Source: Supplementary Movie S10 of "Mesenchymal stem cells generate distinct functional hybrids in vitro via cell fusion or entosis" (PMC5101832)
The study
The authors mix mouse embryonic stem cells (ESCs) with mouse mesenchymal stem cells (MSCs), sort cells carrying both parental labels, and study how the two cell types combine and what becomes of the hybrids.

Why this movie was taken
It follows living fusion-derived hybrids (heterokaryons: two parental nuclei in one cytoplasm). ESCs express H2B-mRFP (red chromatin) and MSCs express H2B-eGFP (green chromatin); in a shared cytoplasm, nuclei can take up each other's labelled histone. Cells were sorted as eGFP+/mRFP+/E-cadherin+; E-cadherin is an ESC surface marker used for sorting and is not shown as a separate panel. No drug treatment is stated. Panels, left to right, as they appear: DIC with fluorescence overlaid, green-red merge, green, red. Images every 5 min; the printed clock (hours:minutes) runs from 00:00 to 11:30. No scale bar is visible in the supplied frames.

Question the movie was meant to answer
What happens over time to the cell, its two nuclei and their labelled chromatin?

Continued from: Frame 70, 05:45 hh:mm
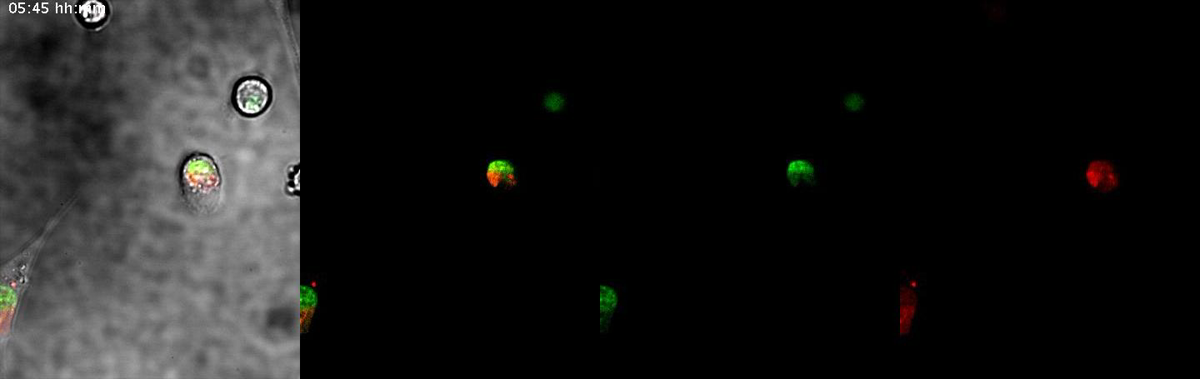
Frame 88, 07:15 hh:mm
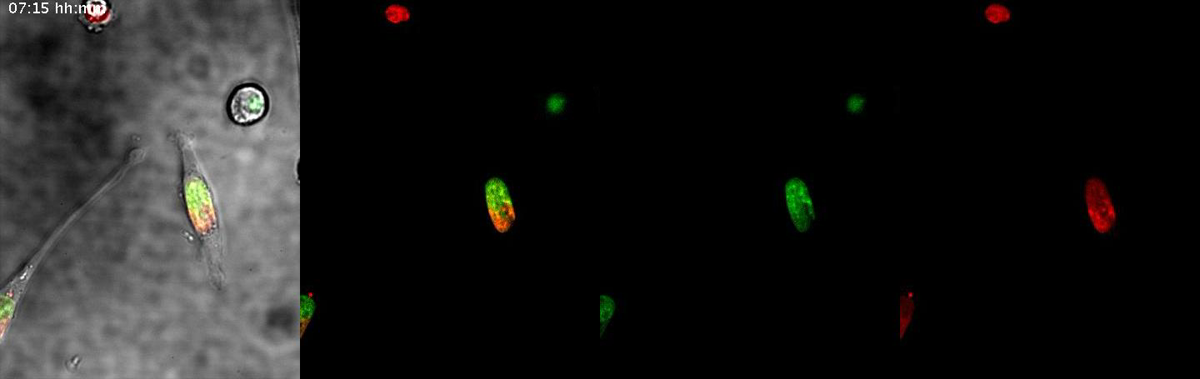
The upper hybrid daughter recovers from its retraction, re-adheres and repolarises. It is still compact at 06:00, spreads thin processes by 06:15–06:30, and narrows into a two-ended spindle by 07:15. This confirms that the rounding was a pause between migratory states, not mitosis or death.

Its nucleus enlarges in profile as the cell spreads, probably by flattening, then lengthens along the cell. The ESC-derived notch is deep at 06:00, largely fills, reopens around 07:00 and is narrower but still open near the parental border at 07:15. This again fits a recurrent fold stretched by tension. The parental halves otherwise taper within one oval, weakening the two-nuclei alternative. Over six hours after division, the territories remain distinct, although H2B-mRFP extends through the MSC-derived half.

The lower daughter stays at the field edge and lengthens a process toward its sister, ending in a widened tip. That suggests active protrusion, not a passive tail. Its H2B-mRFP dot persists beside the nucleus.

The H2B-mRFP-positive bystander brightens again by 06:45, probably through refocusing.

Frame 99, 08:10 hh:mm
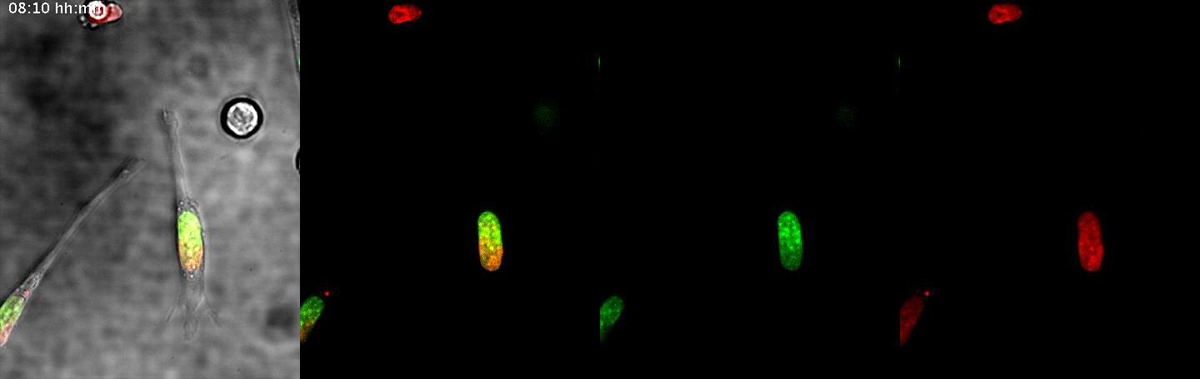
The upper hybrid daughter turns its spindle shape into steady migration. Its body and nucleus advance toward the ESC-derived end, behind a process that frays into a branched, fan-like front by 08:10, while the opposite process stretches into a long tail. Actin-driven protrusion with slow rear release probably explains this.

The chromatin-poor notch near the parental border persists at 07:25 and disappears by 07:35 as the nucleus narrows. The rod-like outline stays smooth even as the nucleus later widens slightly, favouring one nucleus with an unfolded envelope.

The two labels are converging. The MSC-derived end now holds about 70% as much H2B-mRFP as the ESC-derived end, and the ESC-derived end about half as much H2B-eGFP as the MSC-derived end, up from about a sixth at 02:00. The border therefore fades through gain of both labels across it, chiefly of H2B-eGFP in ESC-derived chromatin. Histone exchange probably explains this, but some physical intermingling of chromatin would look the same.

The lower daughter's nucleus edges back into view toward its long process, its H2B-mRFP dot ahead. The rounded neighbour's H2B-eGFP fades almost completely, from focus or declining health. A strongly H2B-eGFP-positive nucleus, probably an MSC's, briefly enters at the field edge.

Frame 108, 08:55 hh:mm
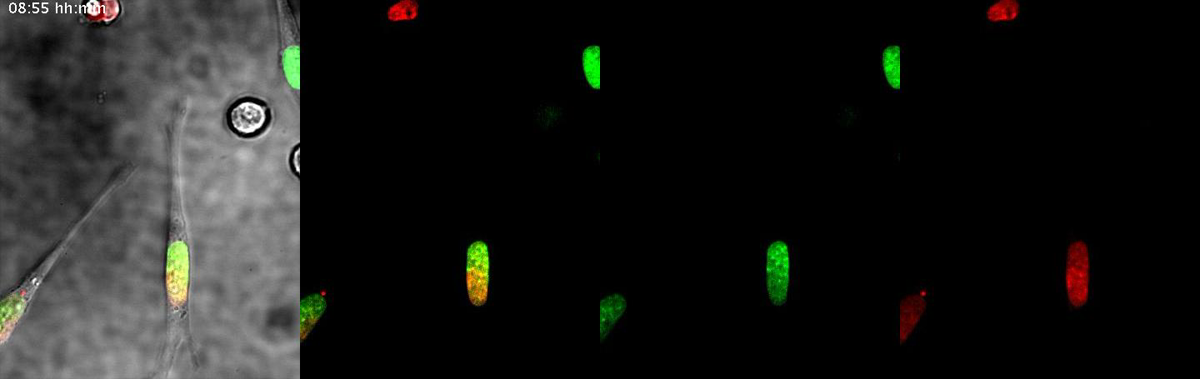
The upper hybrid daughter keeps migrating toward its ESC-derived end, carrying its nucleus steadily forward. Its frayed front narrows by 08:20–08:25, then advances and forks by 08:50, while the tail stays extended behind, as expected when actin-driven protrusion is renewed and the rear releases slowly. The nucleus becomes slightly longer and narrower, probably under tension along the cell. Its outline stays smooth across the parental border, and the territories remain distinct.

The strongly H2B-eGFP-positive neighbour moves farther into view, its elongated cell supporting an unfused MSC. Its bright nucleus shows no detectable H2B-mRFP, so green-to-red bleed-through is unlikely to explain H2B-mRFP in the hybrid's MSC-derived half. This strengthens the case for histone exchange.

In the lower daughter, the nucleus closes most of its gap to the H2B-mRFP dot by about 08:30, but the dot stays discrete and shows no sign of fusion with the nucleus. It still carries no detectable H2B-eGFP although the ESC-derived chromatin beside it does, so a vesicle remains likelier than a micronucleus.

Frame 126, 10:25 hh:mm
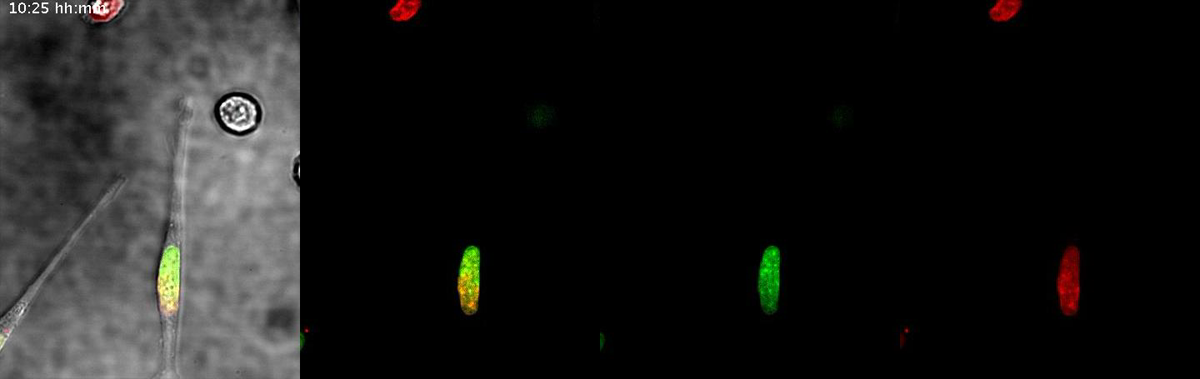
The upper hybrid daughter's migration stalls. Its nucleus advances toward the ESC-derived end until about 09:20–09:25, holds there until about 10:00, then slips back by more than half of that advance by 10:25. The tail tip barely moves and ends in a small knob, so the rear probably stays anchored while the front loses its pull. The fork seen at 08:55 gives way to one broader process. Elastic recoil or actomyosin contraction against the fixed tail could explain the backward shift; motor-driven nuclear movement within the cell is another possibility.

The nucleus stays long and bulges slightly to one side, without reopening its notch. Small bright foci, some carrying both labels, speckle it, possibly heterochromatin clusters. More than nine hours after division, H2B-eGFP still marks the MSC-derived half most strongly, though the label difference between the halves keeps shrinking, and no second mitosis has begun.

The lower daughter's nucleus slides almost entirely out of view, its H2B-mRFP dot moving with it while its long process remains extended. The MSC neighbour also leaves.

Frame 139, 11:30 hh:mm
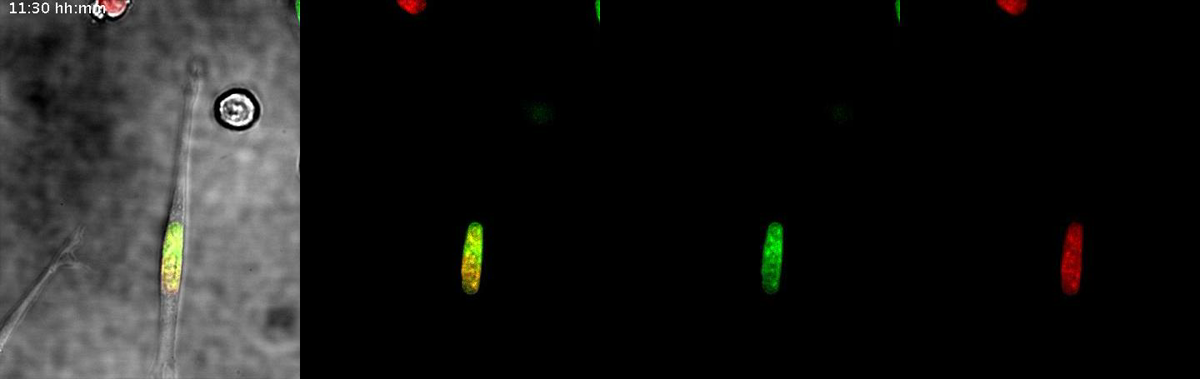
The upper hybrid daughter reverses polarity. Its former tail advances steadily from about 10:45, and the nucleus, after holding still, follows toward the MSC-derived end. The backward slip at 10:25 therefore now looks more like the start of repolarisation than elastic recoil against a fixed tail. New actin-driven traction at the old rear probably pulls the cell; rear contraction may help, but the opposite tip lies out of view.

The nucleus loses its side bulge and becomes slightly longer and narrower, probably under renewed tension. More than ten hours after division, it remains one smooth body with no second mitosis. H2B-mRFP is now nearly even from end to end, while the ESC-derived end still holds only a little over half as much H2B-eGFP as the MSC-derived end. The difference in label ratio between the halves, about 16-fold just after division, is down to about twofold. This fits histone exchange within a shared nucleus; the genomes may keep separate territories, but with labels this blended, partial intermingling can no longer be ruled out, and live imaging cannot prove a single envelope.

The lower daughter moves away, its nucleus and H2B-mRFP dot out of view by 10:45. Its process retracts and ends in a small fork by 11:30. The dot never showed H2B-eGFP, which favours a vesicle or fragment over a micronucleus, but its identity stays unproven.

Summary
An ESC and an MSC had fused before filming, leaving two parental nuclei in one spindle-shaped cell (00:00). Each nucleus already held roughly 40% of the other's level of labelled H2B, so histone made in the shared cytoplasm was entering both. By 00:10 the heterokaryon was rounding and its chromatin condensing, probably under shared mitotic kinases; by 00:15 the nuclear outlines had gone. At 00:50 both sets formed one mass, and by 01:00 there were two daughters, each with chromatin from both parents, so a common bipolar spindle is likely. The bridge between them was lost by 02:00, probably through abscission.

Each daughter then carried one apparently continuous nuclear body with side-by-side parental territories. The soft nuclei bent, notched and lengthened as the cells respread, migrated and repolarised. The upper daughter rounded briefly (05:25–06:00), recovered, and reversed direction late (10:45–11:30) without a second mitosis. In its nucleus the difference in label ratio between the parental halves fell steadily, from about 16-fold after division to about twofold at 11:30. The lower daughter's nucleus left view by 10:45.

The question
The movie answers partly. Clearly, the binucleate hybrid survives and divides (00:10–01:00), and both daughters inherit both labelled chromatin sets. The upper stays viable through 11:30; the lower's later fate is unknown. The two nuclei probably did not fuse in interphase but were replaced, through mitosis, by one mixed-parent nucleus per daughter, the heterokaryon-to-synkaryon route described for other fused cells (PMC7084716). Continuous outlines hold distinct territories at 04:15 and 08:10, the border interlocks around 04:00, and 11:30 shows one smooth nucleus with weak label contrast. A single envelope remains unproven without an envelope marker. Histone exchange means colour cannot strictly trace DNA, so complete chromosome inheritance and lasting genome separation also remain unproven. In the paper's companion movie of a dividing heterokaryon, the labels look more intermixed within an hour of division, so clear side-by-side territories may not be general.

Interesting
1. Both labels spread across the parental border. In the upper daughter, H2B-eGFP at the ESC-derived end rises from about a sixth of the MSC-end level (02:00) to just over half (11:30), while H2B-mRFP at the MSC-derived end goes from about 60% to nearly equal. Convergence does not need shared nuclei: in the paper's undivided heterokaryon the contrast between two separate nuclei falls about fourfold in four hours, there mainly because H2B-mRFP evens out. The pattern is fairly sure; exchange versus intermingling is not settled. Photobleach each territory, swap the tags between parents, label replication with EdU, and paint parental chromosomes using strain-specific sequences.

2. An H2B-mRFP dot travels with the lower daughter's nucleus from 04:55, apart from one brief fading. It never shows the H2B-eGFP that ESC-derived chromatin here carries, so a vesicle or ESC fragment is likelier than a micronucleus of lost chromosomes. Confidence is moderate. Test with DNA, lamin and lysosome staining and centromere probes.

3. Notches recur in the ESC-derived territory or near the parental border (lower daughter 03:50–05:05; upper 05:45–07:25). ESC-derived chromatin may make its side more deformable, or the border may be weak. Confidence is moderate for recurrence, low for cause. Image lamins A/C and B1, measure local stiffness, inhibit myosin, and compare ESC–ESC and MSC–MSC fusions.

